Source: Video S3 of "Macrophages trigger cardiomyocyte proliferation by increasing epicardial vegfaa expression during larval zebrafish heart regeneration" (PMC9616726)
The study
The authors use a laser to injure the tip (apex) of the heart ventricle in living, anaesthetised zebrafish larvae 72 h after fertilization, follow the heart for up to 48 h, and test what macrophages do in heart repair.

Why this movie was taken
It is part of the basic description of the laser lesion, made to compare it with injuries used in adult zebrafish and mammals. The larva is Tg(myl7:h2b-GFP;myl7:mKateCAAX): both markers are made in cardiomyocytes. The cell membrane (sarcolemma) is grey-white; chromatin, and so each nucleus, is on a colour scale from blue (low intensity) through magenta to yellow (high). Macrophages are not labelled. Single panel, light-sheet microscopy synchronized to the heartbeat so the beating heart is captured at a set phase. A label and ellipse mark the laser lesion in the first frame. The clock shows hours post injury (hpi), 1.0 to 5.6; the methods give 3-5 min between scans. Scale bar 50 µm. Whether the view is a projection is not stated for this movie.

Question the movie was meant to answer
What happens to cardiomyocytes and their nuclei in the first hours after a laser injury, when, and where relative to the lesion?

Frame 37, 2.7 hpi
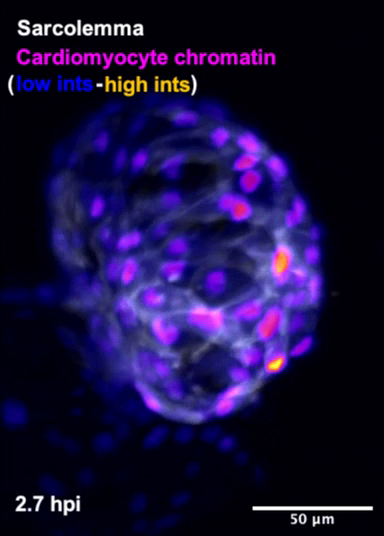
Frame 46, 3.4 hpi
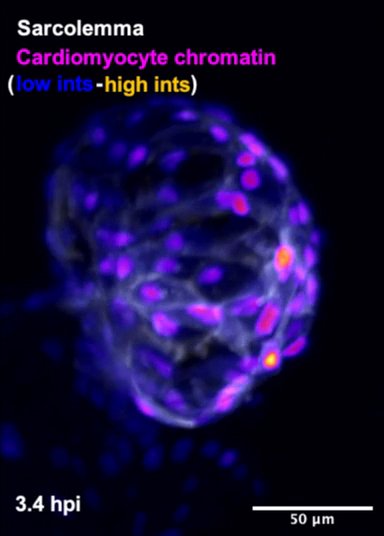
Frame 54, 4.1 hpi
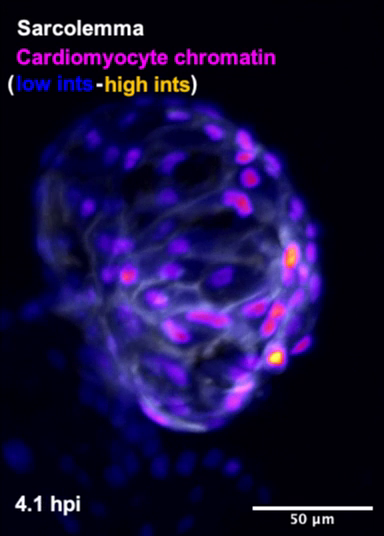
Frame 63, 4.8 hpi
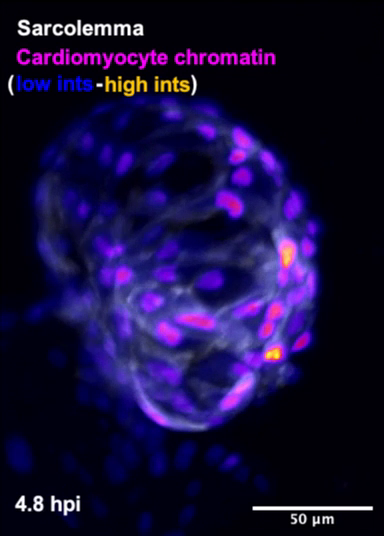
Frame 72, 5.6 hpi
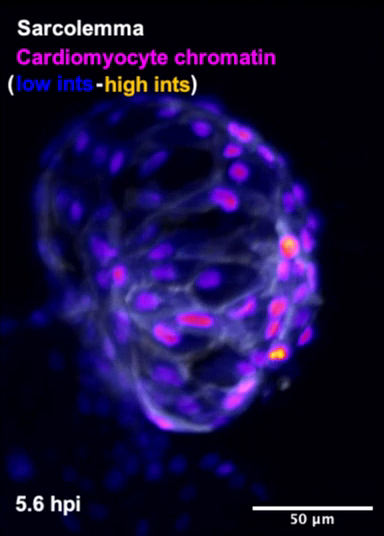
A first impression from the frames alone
Surviving muscle bridges part of the wound while the border cell is still dying. Seen: a finger of membrane on the tip side persists from about 3 hpi, broadens to a web by 4.1 hpi, and with a spur from the opposite border forms a near-complete strand by 5.6 hpi. The pyknotic neighbour is still in the wall throughout. Inference: border cardiomyocytes may start protrusive repair within hours, without waiting for dying neighbours to be cleared. A rotating wall or a deeper trabecula coming into view is the main alternative.

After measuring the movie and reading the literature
Heart muscle bridges wound beside a dying cell
In one laser-wounded fish larva heart, surviving muscle seems to build a strand along the tip side of the hole while a dying cell is still in or on the wall nearby, but the authors already show and label this in another video of the same heart.

After a laser wound at the tip of a larval zebrafish ventricle, surviving muscle must close a hole whose rim includes dying cells. The first reader saw a strand forming on the tip side while a condensed nucleus stayed in the wall. The tests that would settle ownership and cause (z-stacks, mosaic labels, several hearts) cannot be run here. Everything below comes from one strand and one dying nucleus in one heart.

The strand is there, with caveats. Tip-side membrane stands out increasingly from the gap between about 3.4 and 4.3 hours, and a left spur approaches it by 5.6 hours. In this movie I could not show that they join, and the gap does not steadily shrink. Onset is uncertain: filaments are present earlier, the same measure was as high in frames 17-30, and frame 36 is blurred. The condensed nucleus is present in every sampled frame from 21 to the end.

The decisive check was Video S7. Its nuclei match this movie at about 0.8, against 0.19 for another heart, and the dying nucleus sits where predicted in 9 of 9 matched frames. It is the same animal, followed to 11.4 hours. The authors label 'Pioneer cardiomyocytes', then 'Cell adhesion' at this place from about 3 hours, and 'Apoptosis' in the right wall around 6 hours. There the weakest point of the strand rises from 46 to 62 between 2.8 and 5.4 hours, jumps to 84, and reaches wall level by 7.1-7.7 hours. The jump coincides with nuclei appearing abruptly in the gap, probably a change of depth range. The reader's main alternative is thus partly right, though growth before the jump argues against it as the whole story.

My first reading, that the bridge finishes before the dying cell leaves, did not survive tracking: the body drifts outward through the same hours and its exit cannot be dated. Only overlap remains.

The paper states the explanation: border cardiomyocytes extend protrusions until they adhere across the lesion, and Figure S2d marks this strand. A sister study described bridging in the same injury. Lesions also close without macrophages, while apoptotic cells persist longer, though drug-ablated groups close more slowly.

Video S6 shows bridging in another heart but has no dying-cell marker; Video S5 gives no view of the lesion. Active bridging is about 80% likely and already published. Independence from clearance is untested, and interest is low.

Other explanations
(1) Rotation or a change of z range brings an existing trabecula or remnant into view. For: blurred frame 36; abrupt nuclei and the 62 to 84 step in S7; early filaments. Against: gradual rise within S7 frames 24-56, before the jump. About 15% as sole cause; likely a partial contributor.
(2) Necrotic membrane debris. For: bright ragged membrane early, particle labelled 'Debris removal' in S7. Against: the strand lasts hours and becomes wall-like in S7. About 5%.
(3) Passive narrowing or rounding of the heart. Not excluded as a contributor; no steady area shrinkage.
(4) The bright nucleus is not dying. Unlikely: it brightens, and Figure S2a shows a nucleus at this position as the apoptotic example; pyknotic nuclei were TUNEL+ in fixed hearts. This nucleus was not stained.

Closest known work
Nearest: PMC9616726 (source, opened): same heart, same strand, same explanation. Left as new: only the unstated overlap in time with one dying neighbour.
PMC8601713 (opened by passages): same larval laser injury; wound-bordering cardiomyocytes protrude and bridge the wound live (Fig. 5E,H, Movie 7); no dying-neighbour timing in the passages read.
PMC12019606 (opened by passages): adult cryoinjury; border cardiomyocytes extend motile filopodia-like protrusions (3-10 days) and macrophages are needed for protrusion length; later, in collagen.
PMC6858381 (opened by passages): same imaging method and laser wound; immune cells; no muscle bridging in the passages found.
PMC3819623 (search opening only): larval laser lesion model.

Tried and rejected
Claim that the bridge is complete before the dying body leaves (my first draft): withdrawn. A tracker with label text masked shows the body moving outward from S7 x=296 at 5.7 hpi to 304 at 6.7, 306 at 7.3, 312 at 8.0 and 314 at 8.3 hpi (not drift-corrected), and it appears on the outer face by about 7 hpi. After about 9 hpi the tracker runs onto a neighbouring nucleus, so no exit time can be given.
Gap area: threshold-dependent and without a clear trend; fails in early main and late S7 frames. Main-movie bottleneck: seed moved, green channel mixes in hot chromatin. Fixed-box web brightness: confounded before frame 37. First S7 nucleus tracker: picked up label text. The S7 wall path, my positive control, is not fully independent of the strand region. Search for repair before clearance of dying neighbours: no direct match in one query.

